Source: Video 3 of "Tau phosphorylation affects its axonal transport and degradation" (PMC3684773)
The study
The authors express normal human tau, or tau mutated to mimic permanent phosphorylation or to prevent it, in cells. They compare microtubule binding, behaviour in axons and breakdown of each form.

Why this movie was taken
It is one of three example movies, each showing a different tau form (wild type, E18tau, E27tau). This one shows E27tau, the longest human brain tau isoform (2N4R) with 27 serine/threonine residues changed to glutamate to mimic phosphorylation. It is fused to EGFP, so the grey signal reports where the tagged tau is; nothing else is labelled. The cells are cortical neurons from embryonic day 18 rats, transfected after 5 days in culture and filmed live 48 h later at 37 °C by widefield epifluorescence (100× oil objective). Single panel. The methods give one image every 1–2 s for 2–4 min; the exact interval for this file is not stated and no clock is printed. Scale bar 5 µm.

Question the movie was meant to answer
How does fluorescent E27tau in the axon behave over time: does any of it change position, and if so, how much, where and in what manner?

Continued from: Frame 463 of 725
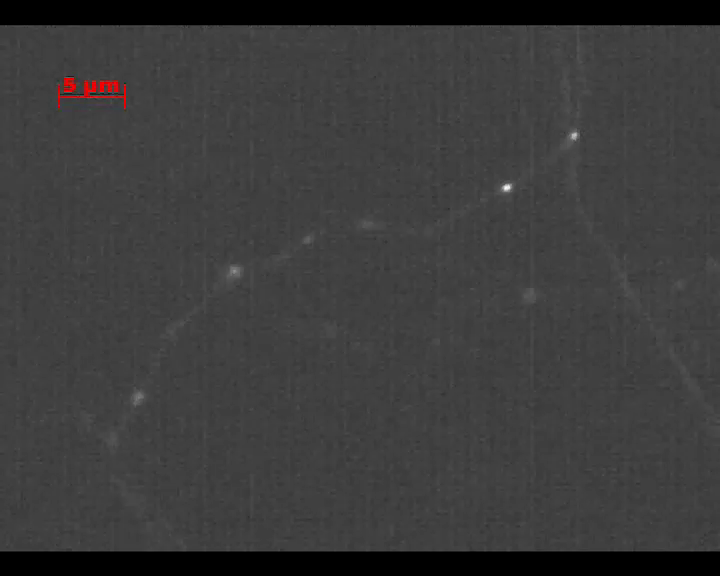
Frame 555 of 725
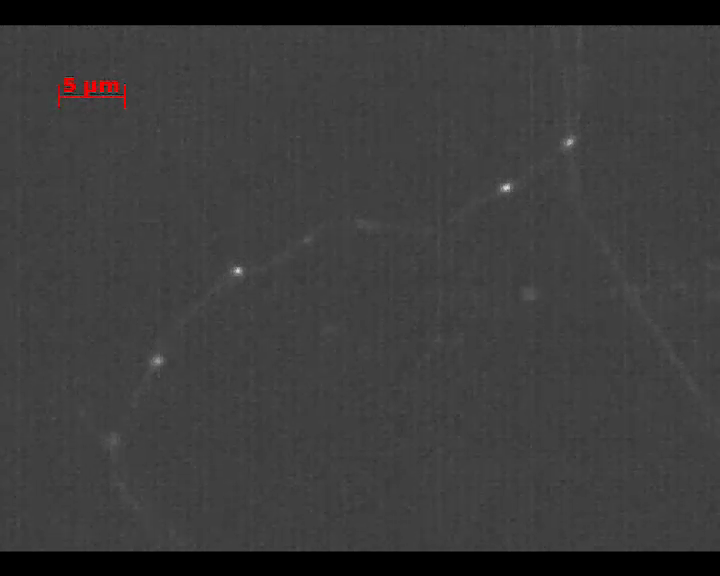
The E27tau-EGFP package that left the far bend keeps travelling up the axon toward the spot behind, but its run gives way to a creep. It covers about 3.2 µm with no clear reversal, closing the gap from about 12 to 9 µm. The first gains of about 1.0 and 0.7 µm shrink to 0.3–0.5 µm over equal times. At 1–2 s per refresh, the rate falls from roughly 0.2–0.4 to 0.1–0.2 µm/s. The dim focus at the bend and the spot behind scarcely move, so axonal sliding cannot explain the journey. Intermittent motor pulling fits best, with more or longer pauses later, as the middle focus showed before. The package stays compact; its sharper look is probably better focus, not added tau.

The middle and small foci rest. The branch focus shifts about 0.6 µm toward the middle focus, mostly late, narrowing their gap to about 5.9 µm. This could be its own movement or local neurite drift. The shaft pool shows no clear redistribution.

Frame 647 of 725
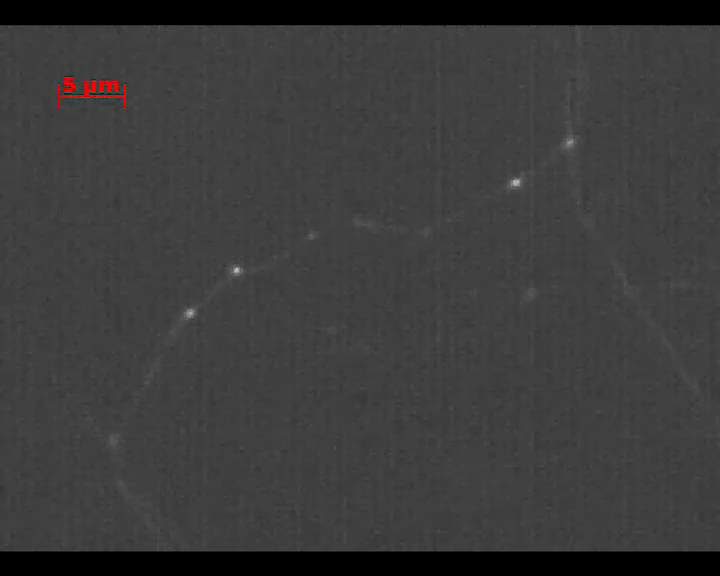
The E27tau-EGFP package from the far bend speeds up again and nearly halves its gap to the spot behind, from about 9 to 4.8 µm. It covers about 4.3 µm without a clear reversal, in alternating gains of about 0.5 and 0.8–1.0 µm. Its earlier creep was therefore a slow phase, not the end of the run. At 1–2 s per refresh, it averages roughly 0.15–0.3 µm/s; part of the unevenness may be sampling. The foci at either end of its path stay put, so motor-driven transport with frequent short pauses remains more likely than axonal sliding. Its compactness suggests that little tau is lost on the way.

The middle focus, after a long rest, restarts late and gains about 0.9 µm, bringing the branch gap to about 5 µm. The branch focus shifts only transiently and returns, so its earlier displacement now looks more like jitter or neurite drift. The small focus creeps about 0.5 µm the same way. The shaft pool shows no net redistribution.

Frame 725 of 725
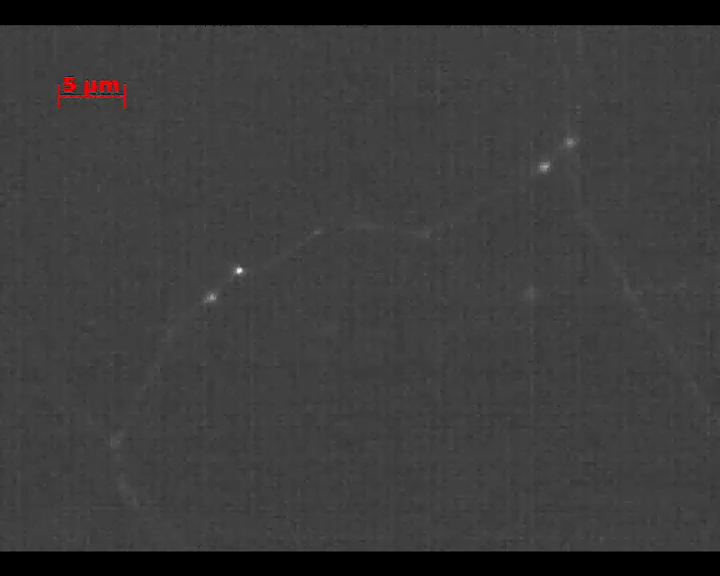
Two E27tau-EGFP packages keep converging on nearly stationary foci, but neither reaches its neighbour before the movie ends. The middle focus closes its gap to the branch from about 5 to 2.6 µm. Most of this comes in uneven gains of about 0.2–0.7 µm, broken by a brief near-pause, then it nearly stops; a tether, an opposing motor or a local obstacle could explain that. The package from the far bend gains about 0.8 µm, creeps, then advances about 0.7 µm late, narrowing its gap to the spot behind from about 4.7 to 2.9 µm. Their different timing again favours separately pulled packages over a sliding axon.

The middle focus loses about a quarter of its brightness while the spot behind sharpens and brightens, so uneven focus along the axon, with bleaching, explains these changes better than tau loss. Overall, E27tau foci are mobile: two make net journeys of roughly 16–17 µm, if the package from the far bend is the focus that first lay past it, in runs, creeps and pauses with rare reversals, all toward the branch. Most shaft tau shows no visible net redistribution, though diffusion within that continuous pool would go unseen. The cell body's direction, the motor and the nature of the packages remain unknown.

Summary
In axons, tau stays on one microtubule site only briefly before hopping on (PMC9205779), and a fraction is thought to advance in motor-driven runs separated by pauses. Here E27tau-EGFP forms a faint shaft pool plus compact foci. Times assume the file spans 2–4 min.

By frame 63 (about 10–20 s), the middle focus has run about 5–6 µm to the kink, sharpening and brightening as it starts. It stalls, reverses briefly, then resumes (frames 143–199, about 24–66 s) and creeps on, ending 2.6 µm from the branch focus, which stays nearly fixed. The small focus makes about 7 µm in bouts, and the spot behind only about 1.6 µm. The focus past the far bend creeps and slips toward the bend, reaching it by frame 391 (about 65–130 s). A package, most simply the same one, then leaves and travels about 13 µm more by the end.

Separate schedules and nearly fixed landmarks favour individually pulled packages over axonal sliding. The shaft pool fades to roughly half or less by the end, but a neighbouring neurite and the isolated spot fade by a similar amount, so bleaching, with some defocus, is likelier than tau loss.

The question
Yes, some E27tau changes position. Compact foci move along the axon in runs, creeps and pauses with rare, short reversals, and all net movement is toward the branch. Net distances range from about 1.6 to 17 µm. Runs average very roughly 0.3–1 µm/s, but the middle focus averages only about 0.07–0.13 µm/s over the whole movie because it often pauses. Frames 1, 63, 167, 391, 463 and 725 show this best.

The answer is clear for the visible foci but partial for E27tau overall. Diffusion within the shaft pool would go unseen, the cell body's direction is unknown, and this is one axon. In the study's wild-type example movie, one focus also travels about 6 µm with an early reversal while another largely stays put, so movement in steps and pauses is not special to E27tau; two single axons cannot show whether the forms differ in speed or frequency.

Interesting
First, a package lingers at the far bend, where a third, fainter process meets the axon, and then leaves at a faster pace. The dim focus at the bend is there before, during and after, and loses no more and gains no more than bleaching predicts, so it looks like a fixed crossing or swelling and there is no sign of tau being deposited. The stop is clear; why it stops is a guess, perhaps altered microtubules or a tether. A microtubule or end-binding marker, with photoconvertible tau to confirm the package's identity, would test it.

Second, every net journey points the same way, which suggests one dominant motor class. The shared direction is clear, though only four foci moved on one axon. An axon initial segment marker would give polarity, and kinesin or dynein inhibition would identify the motor.

Third, the moving foci travel as units despite mutations expected to weaken microtubule binding. In other work, E18tau, which cannot bind microtubules, still fills neurites along their whole length at wild-type levels (PMC7522022), so microtubule binding may not be needed for transport. Tau may ride in membrane-linked or assembled packages. A faint patch just ahead of the middle focus's starting point brightens after it passes and lasts to frame 725, but that stretch already carried signal before, so a slightly thicker axon is as likely as deposited tau. Co-imaging organelle markers and a volume-filling dye, with bleaching of single foci to measure tau exchange, would separate these.

